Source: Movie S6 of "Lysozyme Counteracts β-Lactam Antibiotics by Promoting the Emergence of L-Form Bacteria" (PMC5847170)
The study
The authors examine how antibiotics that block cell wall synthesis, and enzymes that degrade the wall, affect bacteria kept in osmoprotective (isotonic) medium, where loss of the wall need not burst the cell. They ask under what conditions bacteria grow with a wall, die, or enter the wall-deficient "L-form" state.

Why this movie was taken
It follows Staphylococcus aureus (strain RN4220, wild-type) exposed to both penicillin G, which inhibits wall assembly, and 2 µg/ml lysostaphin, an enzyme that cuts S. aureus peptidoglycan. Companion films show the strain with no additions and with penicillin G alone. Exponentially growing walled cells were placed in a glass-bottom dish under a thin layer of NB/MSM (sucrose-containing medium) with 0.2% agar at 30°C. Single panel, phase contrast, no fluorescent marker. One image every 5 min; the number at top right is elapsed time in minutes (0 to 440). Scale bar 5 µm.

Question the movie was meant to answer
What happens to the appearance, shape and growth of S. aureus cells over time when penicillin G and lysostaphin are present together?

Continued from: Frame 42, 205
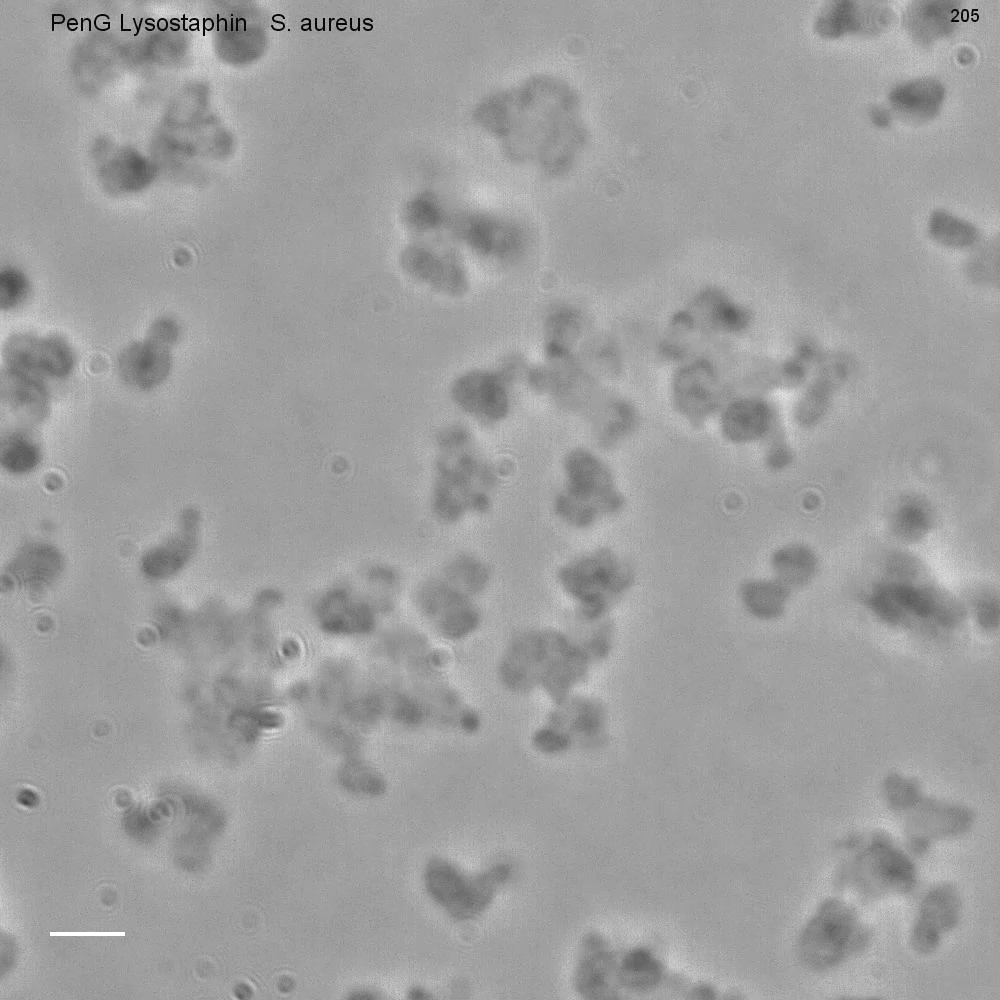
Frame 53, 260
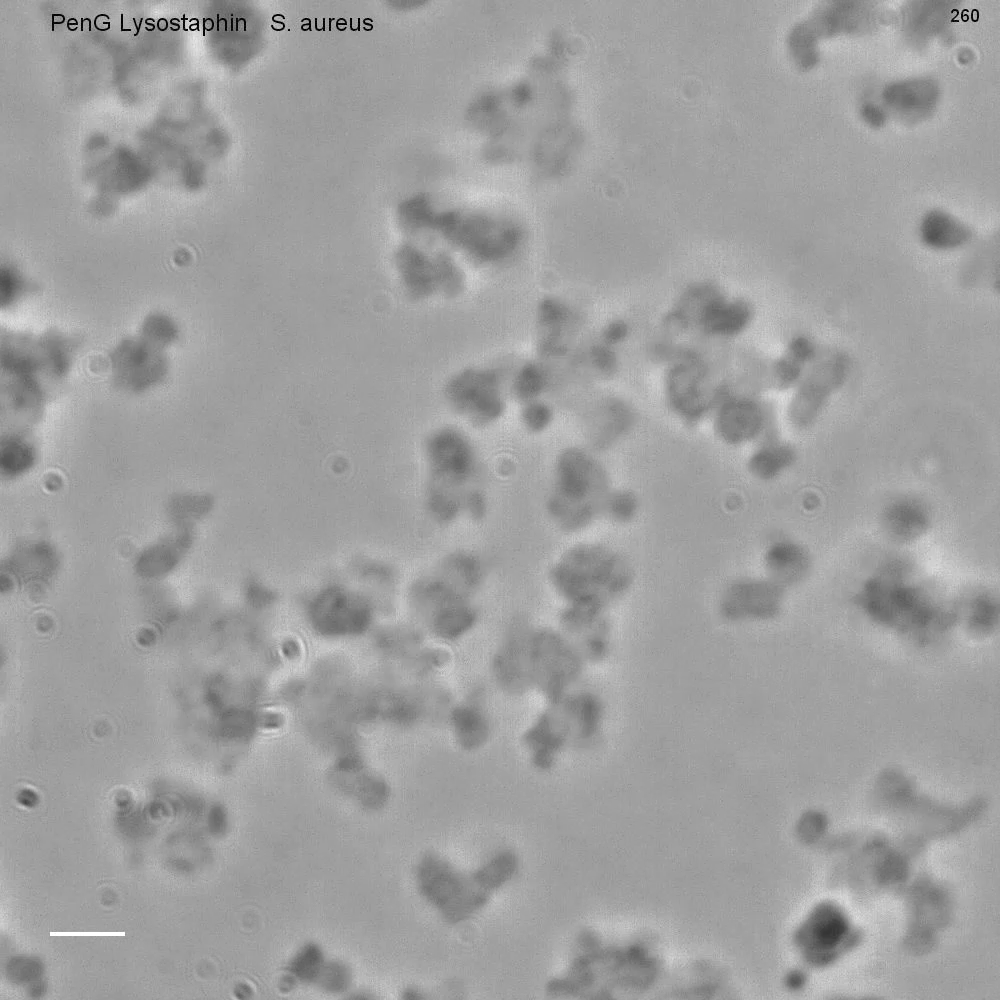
The L-forms are in sustained growth, and their buds now enlarge into substantial bodies. In the central column, one cell draws out a side lobe from about 215 min, and by 260 it is a round bulb on a narrow neck. Beside the dark cell above, a small sphere emerges around 240 and reaches nearly 2 µm by 260. The heart-shaped cell's thin arm fattens and the bent tube's tip widens, so cytoplasm is probably filling these protrusions. In the dumbbell left of the blurred right-hand cluster, the lower half stretches into a rod about 4 µm long while its partner narrows slightly, so growth and transfer through a neck may both contribute.

The uppermost central cluster extends a process that becomes beaded by 250-260, resembling pearling, in which surplus membrane pinches a tube into lobes.

The most abrupt event is at lower right. A pale cell there draws out a taper tipped by a small, dark sphere at 235. Between 250 and 255 the taper disappears and the cell contracts into a dense body, leaving the 1.2 µm sphere beside it. The taper has probably snapped or thinned beyond view, letting the cell round up and thicken; its darkening within 10 min is too fast for growth. A nearby cell's process swells into a round tip about 2 µm wide in the same five minutes. A hidden tether remains possible, so I call this a probable scission.

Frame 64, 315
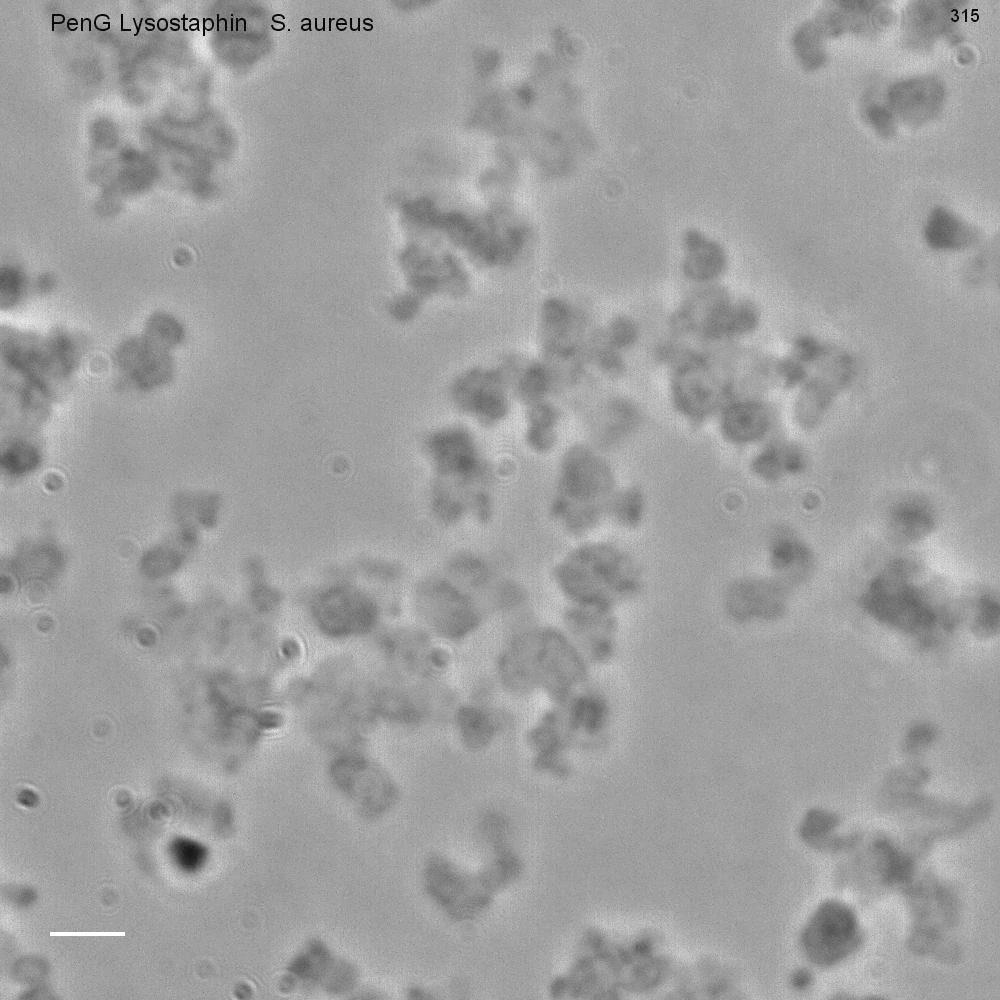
The L-forms keep budding, and some buds now form lobes of their own, although the cells cover only about 5% more area than at 260 min. In the right-central cluster, a faint bulge around 280 min is followed at 285 by a separate-looking sphere about 2.2 µm wide. It grows steadily to nearly 3 µm by 315 and bears a small knob by 305-315. The sphere may have been extruded from a cell below, though one lifting from the cluster could look similar; its contact with the cluster means scission remains unproven.

The small sphere below the central dark cell becomes two-lobed, and the heart-shaped cell lengthens its arm into a curved process as its body thins, so cytoplasm is probably moving into it. The upper central group pushes out a bulb within about 10 min, faster than growth alone would suggest, so stored surplus membrane probably supplied it. The dumbbell barely changes, so growth is uneven.

At lower left, a dense body replaces a pale, ring-like cell between 295 and 305, by way of an intermediate grey body in the same place. Its total darkness is about four times the ring's, too much too fast for growth, so it either rounded up sharply or was joined by material from above. The earlier dark cell at lower right has since paled and kept its volume, which favours transient thickening over death there.

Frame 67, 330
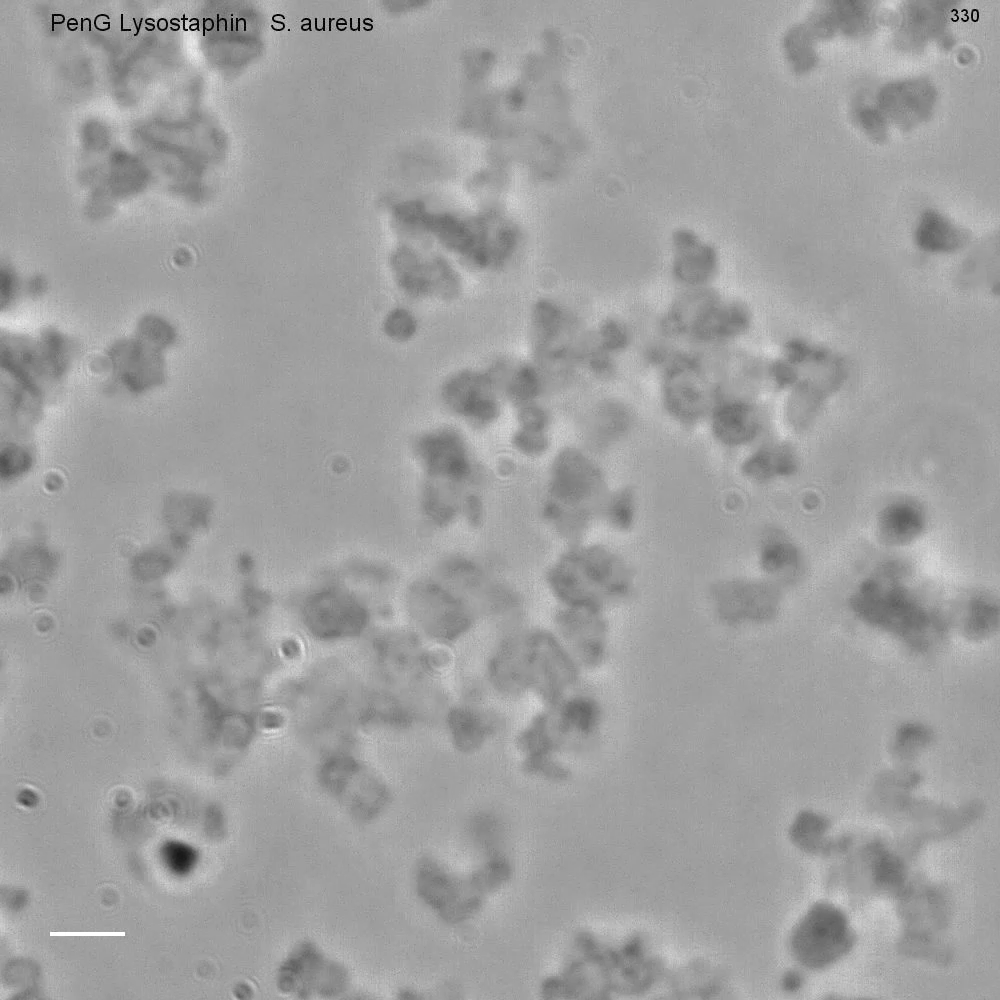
The L-forms now give their clearest evidence of scission. The bulb that the upper central group recently extruded is still joined at 315 min, but by 320 it is a round body about 2 µm wide, separated by a visible gap that persists to 330. Membrane tension probably rounds up both sides once the neck breaks, while surplus membrane would have made the neck narrow enough to fail. A tether too thin for phase contrast could remain, and the slow collective drift of the cells may have helped pull the bulb free. No septum is apparent. The new body stays dark and keeps its size, so it seems intact, but its viability awaits further growth.

The small two-lobed body below the central dark cell becomes more sharply waisted. The heart-shaped cell's arm fades toward its tip, through either thinning of the connection or lifting out of focus. The dense lower-left body remains compact and shows no recovery, making a transient overlap less likely.

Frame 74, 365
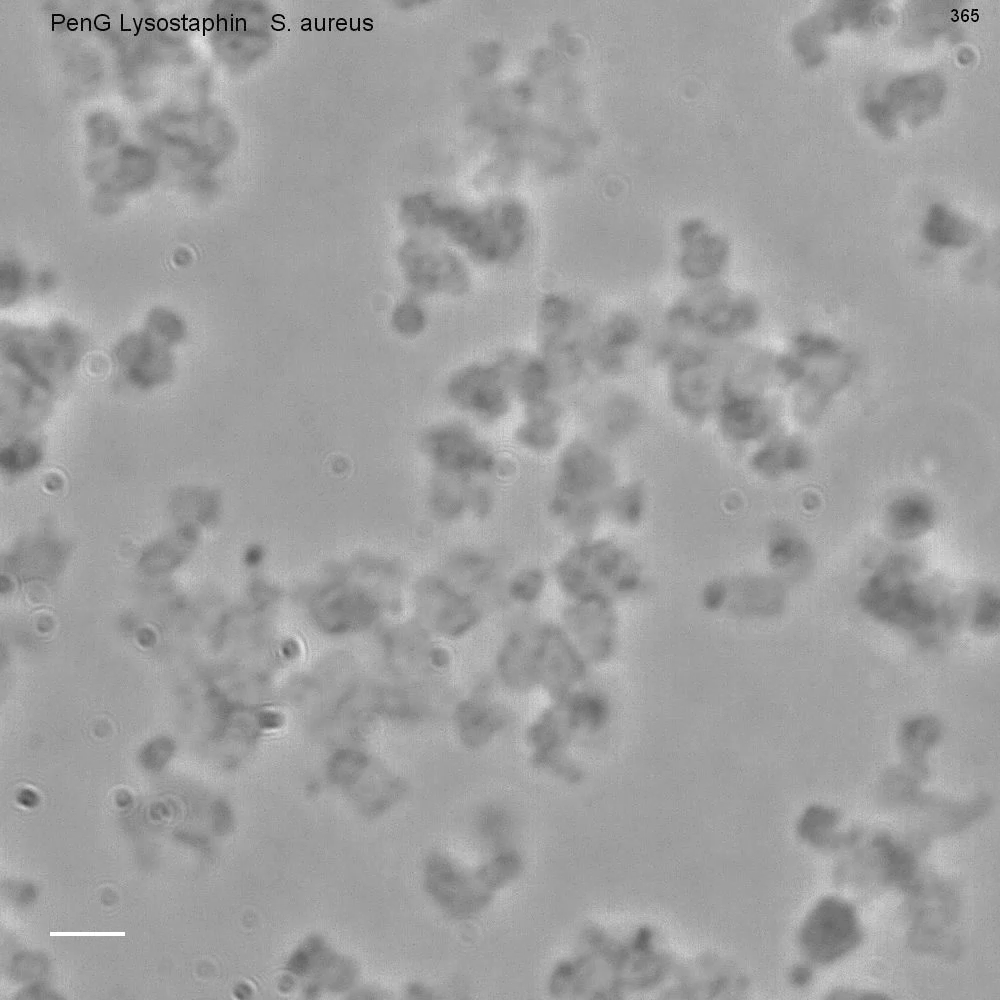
The L-forms keep turning surplus membrane into new rounded lobes, which quickly fill with cytoplasm. The pale, elongated body left of the blurred right-hand cluster has a compact, dark knob at its far end by 350 min, and it persists. In the central group, a pale pointed edge reaches toward an empty gap at 330-340, carries a small, dark sphere at its tip by 345, and the sphere is about 2 µm wide by 350. Its growth from the tip makes extrusion likelier than a cell drifting into focus. Above the lower-left cluster, a pale stalk rounds up its tip from about 330 into a compact, dark knob by 350.

The bulb that separated earlier stays round and widens slightly, from about 2.1 to 2.3 µm, but a faint grey bridge crosses its gap by 345 and persists to 365. A tether may have refilled, or the two bodies may have come into contact, so the earlier separation may not have been complete.

The dense lower-left body vanishes between 355 and 360 min, leaving a thin, pale strip. The ring-like cell it replaced does not reappear, so this was not simply another body passing over an unchanged cell: the cell itself was probably lost, by lysis or detachment. The knob above was present before this, so it is not the same object displaced.

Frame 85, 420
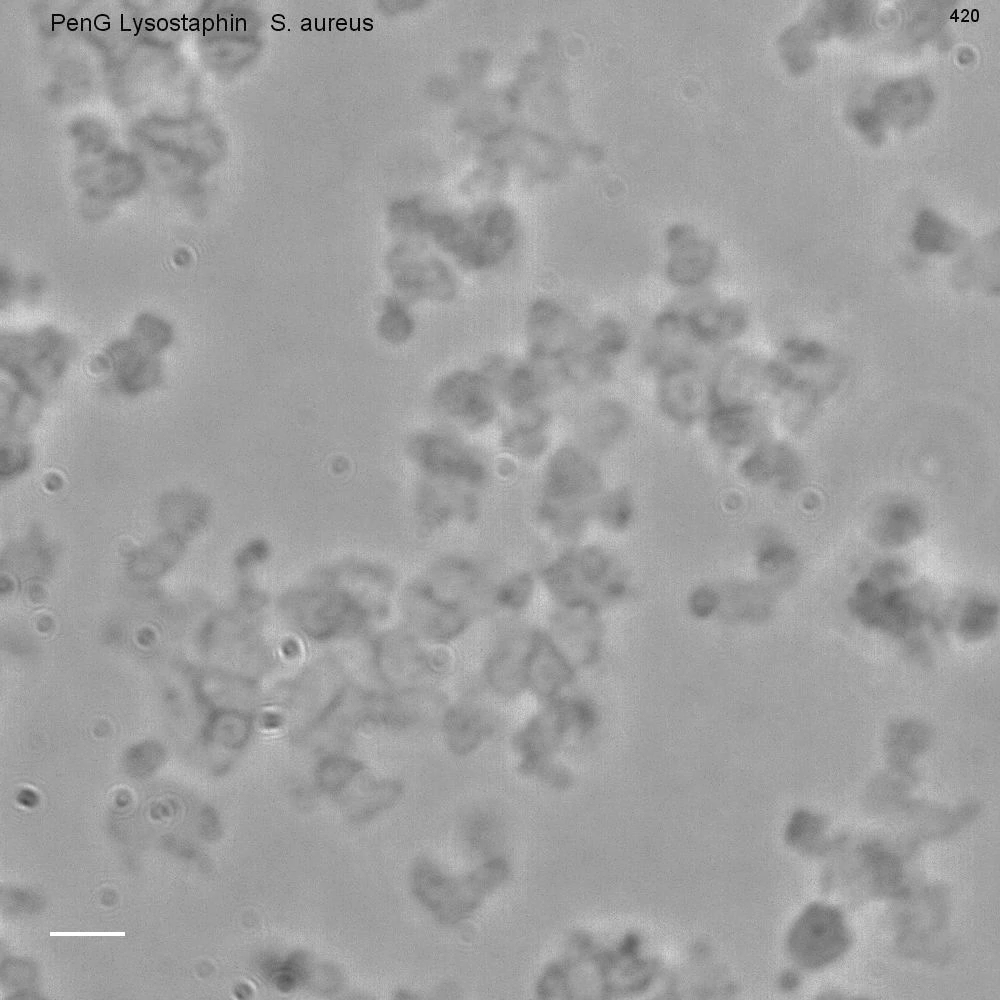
The L-forms continue to bud, but the population is losing density: total phase darkness falls by about 15% from 365 min and pale margins drop out of view, while fixed specks keep their contrast. Cytoplasm is probably thinning through flattening, swelling or loss of contents.

The bulb beside the upper central group, round at 365 min, develops a point facing its parent by 385-390 and by 420 carries a small knob there, having widened to about 2.5 µm including the knob. It may be alive and budding, but a faint bridge still spans the gap, so cytoplasm entering through a tether would look similar.

Elsewhere, growth is clearer. The knob on the pale, elongated body beside the blurred right-hand cluster rounds up and widens from about 1.5 to nearly 2 µm. The small body above the lower-left cluster becomes two-lobed between 410 and 415, its darkest material shifting into the new lobe, as if cytoplasm flowed through a neck. The pale uppermost cluster also extends a side process.

In the right-central cluster, one cell holds an internal ring and spot, already present at 365 and sharper later, probably a vacuole or enclosed vesicle formed from surplus membrane, although focus may contribute. Proliferation is slow and uneven, without widespread lysis.

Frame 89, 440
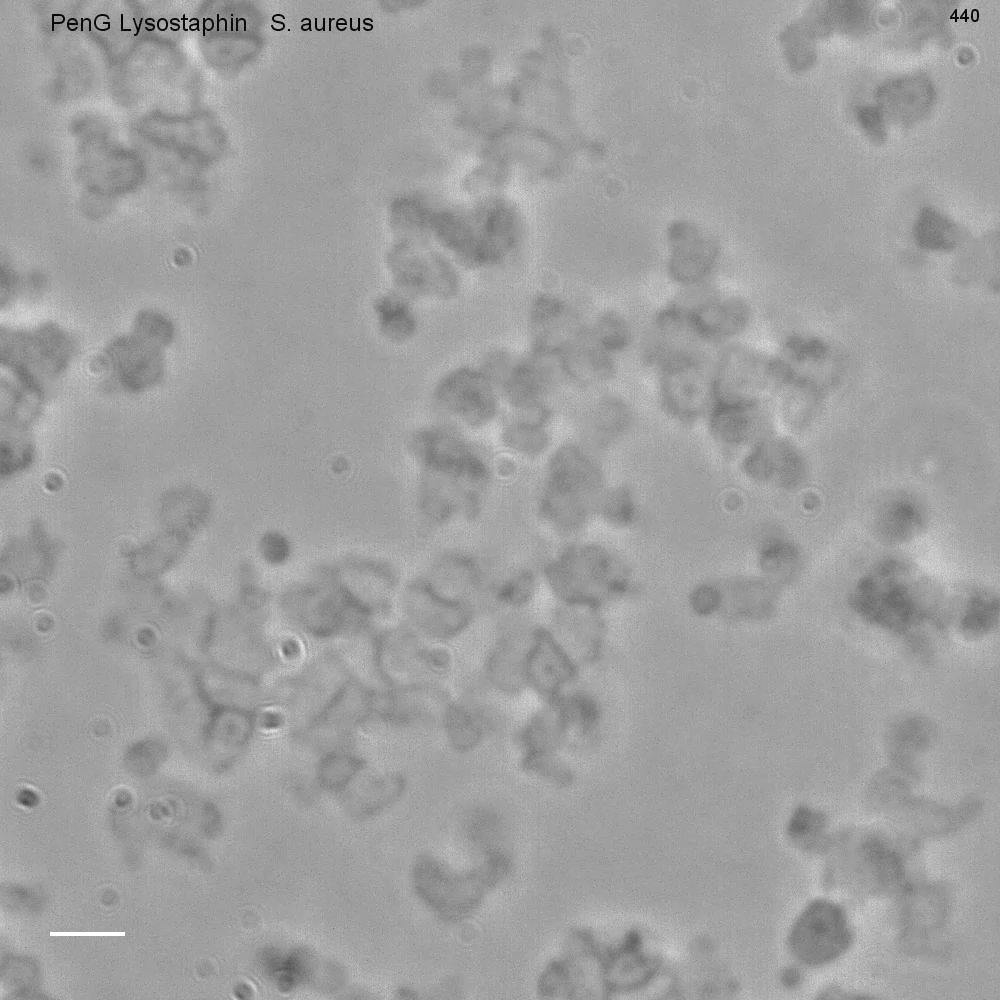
An L-form bud has probably pinched free here, by rounding up rather than by making a septum. The small body above the lower-left cluster stays two-lobed through 435 min, then by 440 a smooth, dark sphere about 2 µm wide lies beside its old position, clear of the pale stalk left behind. Breakage of a thin neck would let membrane tension pull the lobes into one sphere within minutes, which implies they still shared cytoplasm. Arrival of another body while the first retracted is possible, and a tether could be too thin to see.

The bulb near the upper central group keeps a dark knob but shows no further extrusion, so its fate remains open. Most other L-forms barely change, and the sharper internal rings partly reflect focus. Over the movie, walled cocci swelled, lost their spherical form and budded as wall-deficient cells. They persisted without widespread lysis, though completed proliferation is shown by only a few probable scissions.

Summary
*S. aureus* normally resists turgor with a cross-linked wall. Penicillin G blocks new cross-linking and lysostaphin cuts existing bridges, while sucrose medium reduces the osmotic load on the exposed membrane. At 0 min the cells are compact cocci in small groups. By 55-125 min they swell into smooth spheres without dividing; one widens from about 1.8 to 3.7 µm. It pales at first, as if taking up water, but from about 55 to 100 min its darkness keeps pace with its volume, so biosynthesis probably continues. From about 130 min groups loosen and spheres become oval or lobed, as expected once little rigid wall remains. By 205 min many cells extrude buds and tubes, probably because membrane surface outgrows volume. Some buds fill within minutes as cytoplasm moves into them. Probable scissions appear at 255, 320 and 440 min, without a visible septum, although thin tethers could persist; a faint bridge later appears behind the 320 min bulb. Total cell area stops rising after about 315 min and the cells pale. Most persist, and widespread lysis is not seen.

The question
With both agents present, cocci swell, lose their spherical form and grow as irregular, budding bodies resembling L-forms. The movie answers clearly for appearance and shape: compare 0 and 125 min (swelling without division) with 205 and 330 min (lobes, buds and tubes). It answers partly for growth. Individual cells and buds enlarge, but overlap, cells arriving from the medium and possible tethers prevent a reliable count of new cells, and expansion of the field stalls by about 315 min. In the companion film, untreated cocci divide until they fill the view, while cocci in penicillin G alone enlarge by only about a fifth in outline during the first hour and then stay compact, dark and undivided to 495 min. Lysostaphin is therefore the likely reason the cells swell and bud here, as expected if cutting the existing wall releases a membrane that penicillin G alone leaves enclosed. No lysostaphin-only film was available, and phase contrast cannot confirm that the wall is gone.

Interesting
1. Many cells change shape within minutes around 130 min, after long swelling. Wall strength may fall below a threshold, although fluid motion or overlap could contribute. Moderately sure of the timing, unsure of the cause. Test: label peptidoglycan and membrane, and vary the lysostaphin dose.

2. One swollen cell gains a pale compartment from about 110 min, loses it between 145 and 150 min, and survives with faint strands beside it. Surplus membrane may fold inward as a vacuole, then open outward, relieving the excess differently from budding. Moderately sure it was a vacuole and that it burst outward. Test: image membrane dye and a fluid-phase tracer in three dimensions.

3. From about 275 to 440 min the cells' total phase darkness falls by about 30%, although fixed specks keep their contrast and a few buds still enlarge. Growth may be limited by metabolic damage, such as the oxidative stress that limits wall-free *B. subtilis* and *E. coli* (PMC4510147), or by nutrients; flattening could also cause paling. Confident of the paling and unevenness, unsure of the cause. Test: track cytoplasmic GFP and membrane potential, renew the medium, and compare anaerobic growth or antioxidant addition.

